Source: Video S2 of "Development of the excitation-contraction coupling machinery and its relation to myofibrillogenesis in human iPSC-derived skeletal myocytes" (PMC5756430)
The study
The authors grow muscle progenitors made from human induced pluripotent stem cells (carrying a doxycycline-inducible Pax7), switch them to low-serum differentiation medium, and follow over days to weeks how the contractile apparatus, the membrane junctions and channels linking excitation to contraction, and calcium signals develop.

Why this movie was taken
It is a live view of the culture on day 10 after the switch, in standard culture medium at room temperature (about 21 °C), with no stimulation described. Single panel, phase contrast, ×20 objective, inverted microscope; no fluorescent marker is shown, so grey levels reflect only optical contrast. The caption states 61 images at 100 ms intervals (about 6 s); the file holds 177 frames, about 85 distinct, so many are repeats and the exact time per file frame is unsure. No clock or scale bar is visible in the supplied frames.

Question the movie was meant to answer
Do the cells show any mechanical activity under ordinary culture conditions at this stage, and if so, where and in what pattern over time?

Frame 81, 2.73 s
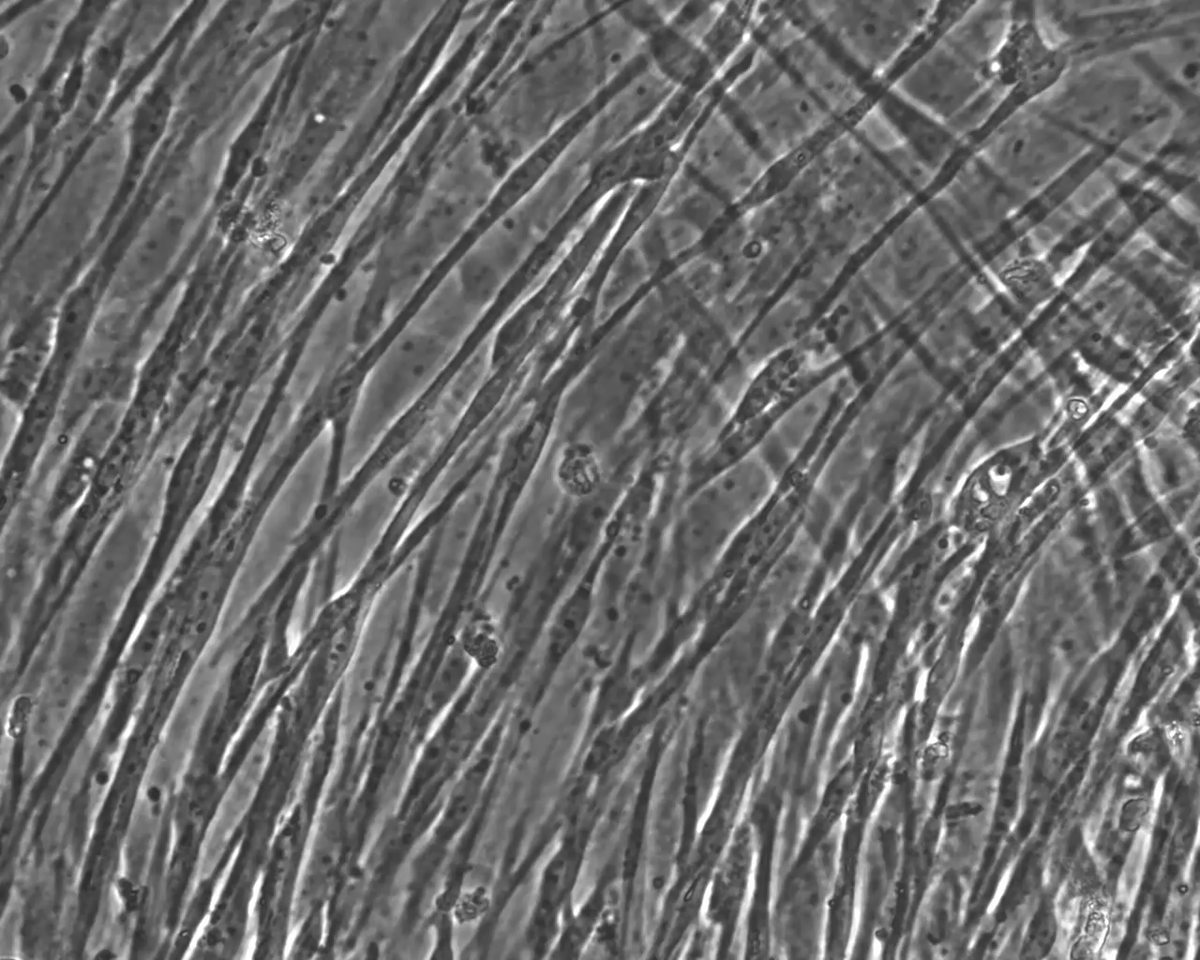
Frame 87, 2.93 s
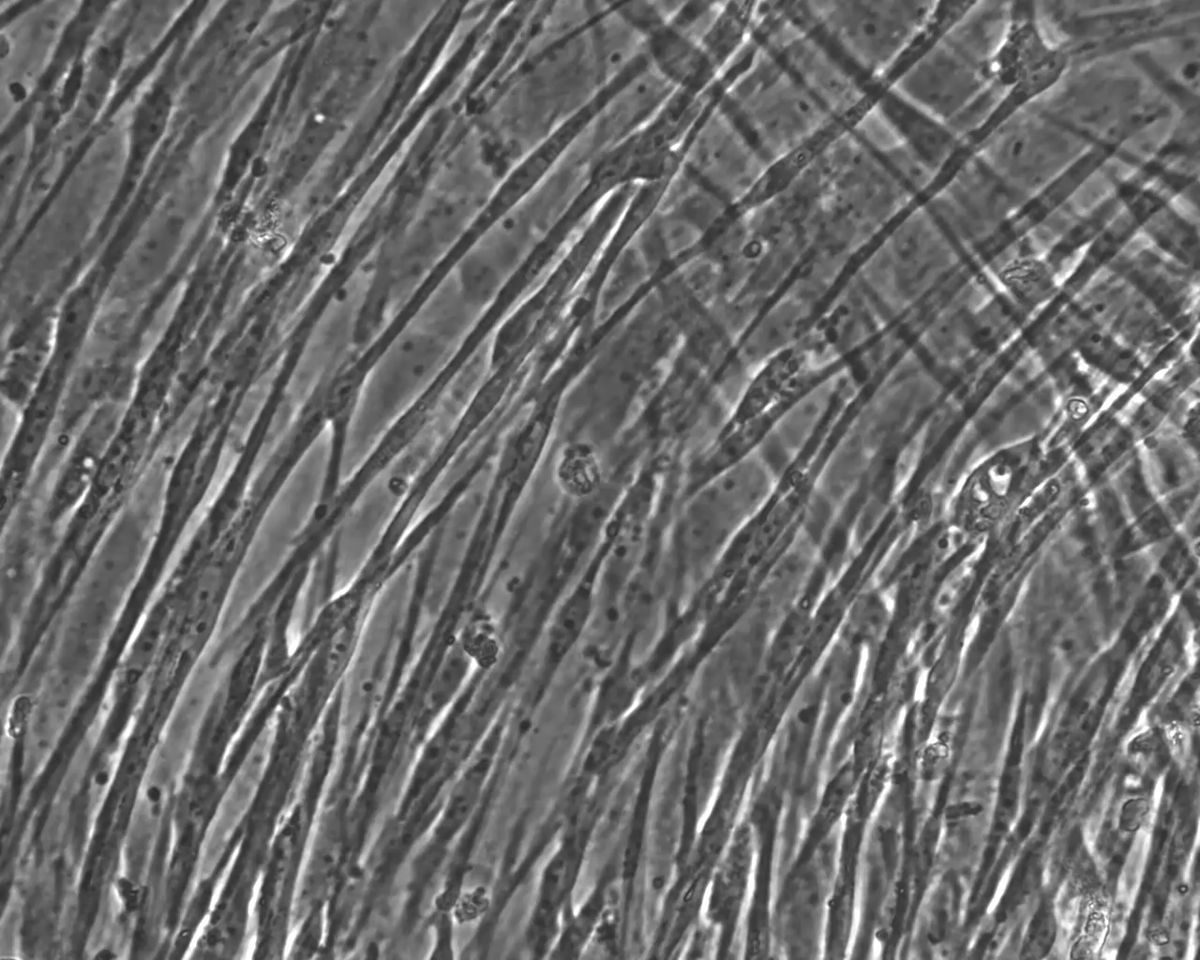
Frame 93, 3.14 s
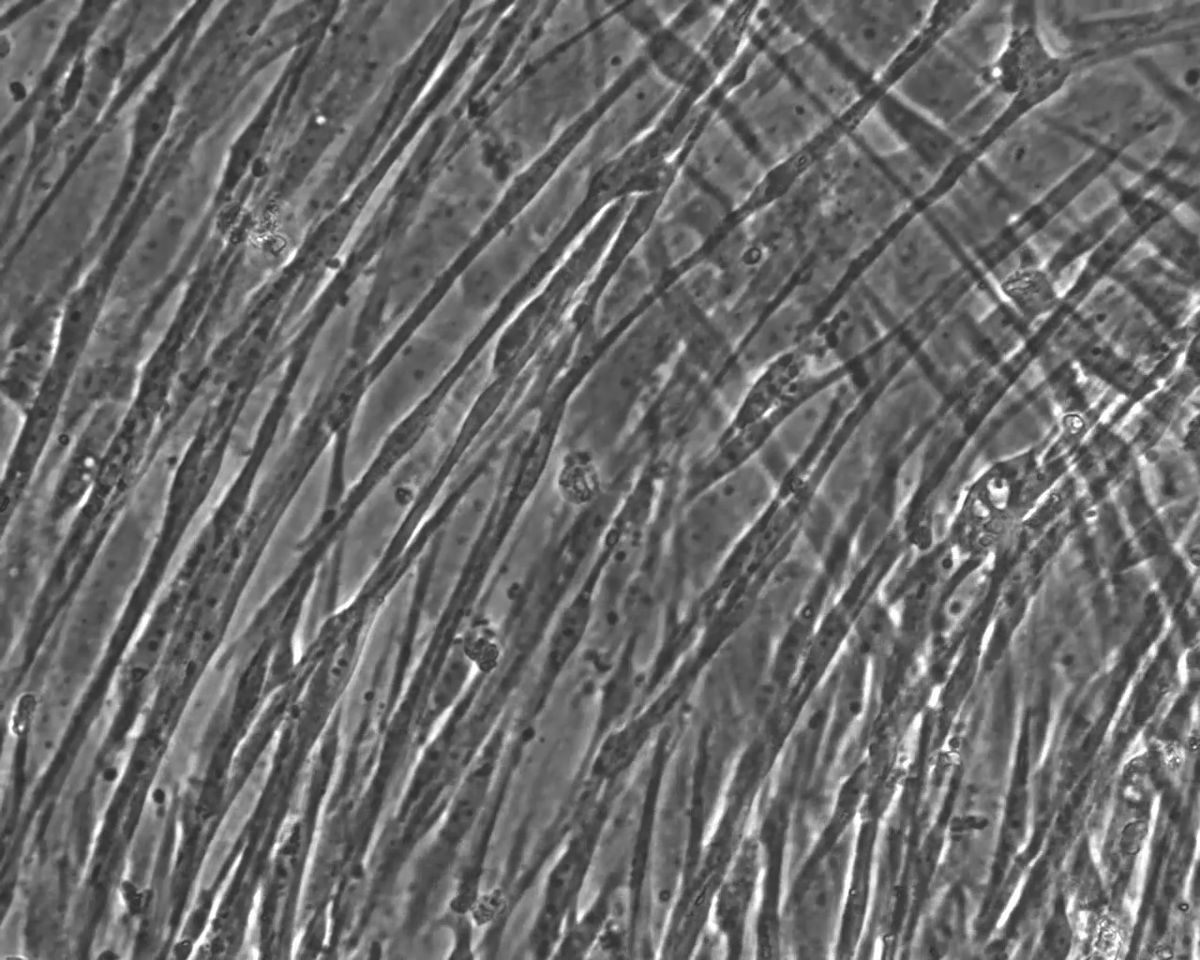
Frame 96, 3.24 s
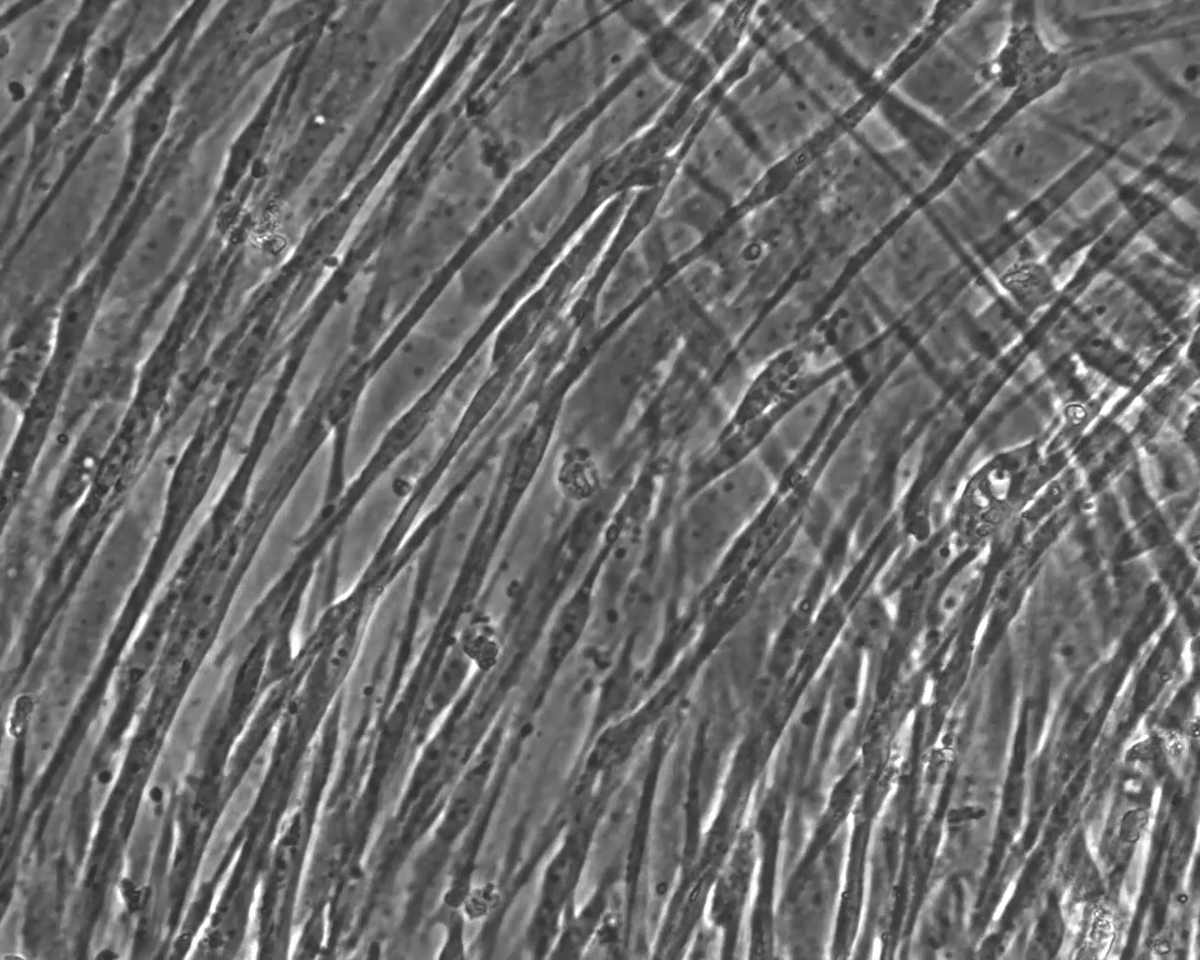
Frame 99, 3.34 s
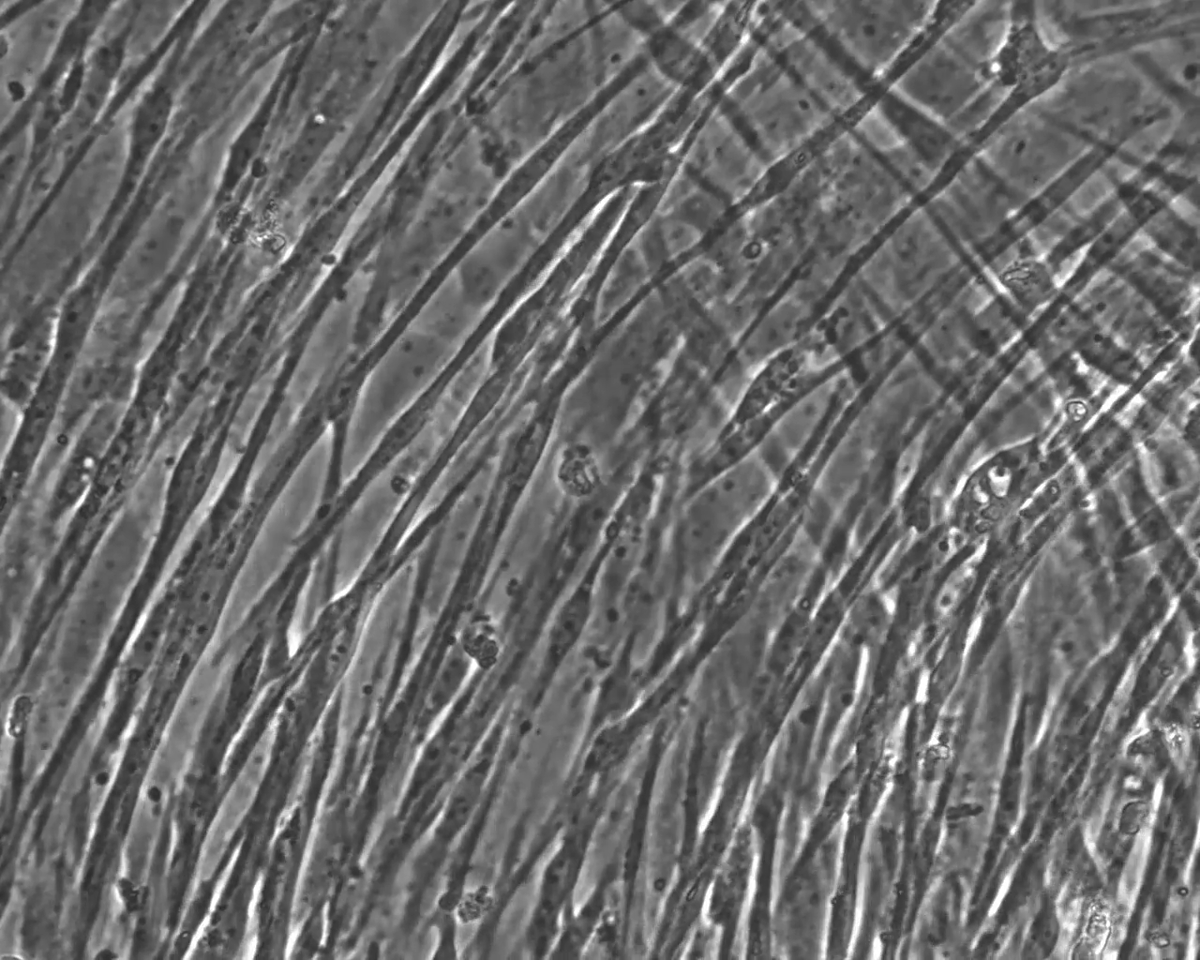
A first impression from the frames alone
The far-side bundle moves before the dense region, an order that recurs in each twitch. The frames show the far-side bundle already displaced at about 3.03 s while the dense cells hold their resting position; one image later both have moved. In the first and third twitches the bundle is nearly complete while the dense cells are still advancing, so the order appears fixed. Muscle action potentials should normally cross a ×20 field in much less than 100 ms, so the lag is hard to explain by conduction alone. Inference: a fixed leader with a slower follower, triggered through weak electrical coupling, by stretch, or by a common source outside the field. Slower force development in the dense cells is the simplest alternative.

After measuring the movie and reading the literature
Left-side muscle cells twitch just before right-side
In one short film of lab-grown human muscle cells twitching by themselves, the left side started before the dense right side in the one twitch whose start was caught, and was further along in the other two, by an estimated hundredth of a second or so.

What cannot be settled comes first: one field, three twitches, the start caught once, and no measure of voltage, calcium or coupling. The cause is therefore inferred.

Day-10 human iPSC-derived muscle cells twitch three times in this six-second film, and most of the field joins each twitch. The first reader noticed that one side moves first. That is correct. In file frame 90 the left has made about half of its movement while the dense right-hand cells have made 2%; undisturbed resting frames measure near zero.

In the other two twitches the first moving image shows both sides moving, with the left further along: 0.91 against 0.76, and 1.02 against 0.94, of the next image. Regions were fixed by position and each twitch normalised to itself. Left leads in 12 of 12 comparable rows in all three, and the block order recurs (Spearman 0.75 and 0.66 with the second twitch). So the order is consistent in three of three twitches, too few to call it fixed.

Two details need correcting. The branched bundle is not a distinct leader: the lead is graded, greatest at the left edge, and its contours run within six degrees of the fibres, so it spreads across them. And the lag is less than an image. Aligning twitches by their relaxation gives about 9 to 14 ms, or 5 to 20 ms for onset if the alignment is varied.

Readout artefacts fit poorly. Row does not matter, the order recurs within image columns, and the onset image is sharp and unblended. The left is not merely dragged: its strain at onset is a half-size copy of its peak pattern, while the right has little.

One measurement argues against a plain delay: the left also relaxes later, in all three twitches. The two regions differ in twitch duration as well as start, so local muscle properties play some part.

The likeliest reading is excitation spreading through connected myotubes, or reaching both groups from outside by unequal paths. Cultured muscle on electrode arrays shows spikes crossing in 12 to 21 ms at about 0.2 m/s, in varying directions (PMC6190753); incomplete fusion has been proposed as the link (PMC5095645). With an inferred scale, the present lag means 0.01 to 0.04 m/s, so an added delay or detour is needed. Stretch triggering is not excluded.

The source text read reports only that spontaneous contractions occur; no figure opened shows their timing, and Video S1 is too slow. High-speed voltage imaging of a wider field with a gap-junction blocker would decide.

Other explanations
1. Common source outside the field with unequal paths or latencies. FOR: lead greatest at the left edge; cannot be told apart from spread across the field. AGAINST: nothing direct. About 22%.
2. Regional difference in contraction kinetics with simultaneous excitation. FOR: the left also relaxes later in 3 of 3 twitches, so the regions do differ; only three sampling phases. AGAINST: right 0.03 while left 0.48, and the fitted rise is similar, so slower force build-up alone fits poorly; a difference in latency remains possible. About 12%.
3. Stretch from the left triggering the right. FOR: left nearly half contracted when the right starts. AGAINST: right displaced only 0.1-0.6 px at f90. No blocker, so untested. About 7%.
4. Readout or codec delay. FOR: a column-wise readout would recur in the same order, and column explains 0.77 of f90 variance. AGAINST: row explains 0.04; within a column the f90 fraction still varies with height (Spearman -0.63) and order still recurs (0.46, 0.32); contours follow the fibres; f90 is not a blend (R2 0.48) and is as sharp as rest (0.98). A readout sampling the left later would also make it more relaxed, the reverse of what is seen. About 3%.
5. Passive drag or stage drift. AGAINST: left strains internally while the right is still. About 1%.

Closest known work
Nearest: PMC6190753 (opened). Primary muscle cultures on a dense electrode array; all 9 cultures became synchronised, spikes cross the chip in 12 or 21 ms at about 0.2 m/s, from differing start points and in opposite directions. Same: synchronous spontaneous activity with a millisecond order across a culture. Left as new: the order is seen in contraction, in human iPSC-derived cells at day 10, across fibres, with an apparent speed below theirs. Their variable direction warns that 3 of 3 twitches may not mean a fixed order.
PMC5095645 (opened): rat myotubes, bursts nearly synchronous or propagating at 150-200 cm/s; incomplete fusion proposed. Electrical and much faster.
PMC5760720 (opened): Pax7-derived human myotubes contract spontaneously; no spatial order in the passages read.
PMC7712960 (opened): iPSC myotubes, evoked contraction at 50 fps; no propagation in the passages read.
PMC12143780 (opened): mechanical extending wave along frog fibres at 5.35 m/s; far faster.

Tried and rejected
Row-wise shutter, frame blending, codec lag, blur and drift were tested and not supported. Column readout is not wholly excluded but fails the within-column, contour and relaxation checks. A whole-image 100 ms lag is rejected: by f96 the right has relaxed further than the left. Left/right sets first chosen on f90 and a shared denominator could favour the result, so both were replaced; the order held but correlations fell. Strain maps are patchy, with local lengthening as well as shortening. Two scripts failed on code errors and were rerun (18, 31). Nine searches (the first version of this report miscounted seven) found no mechanical lag map in iPSC muscle cultures; this is not proof of absence.

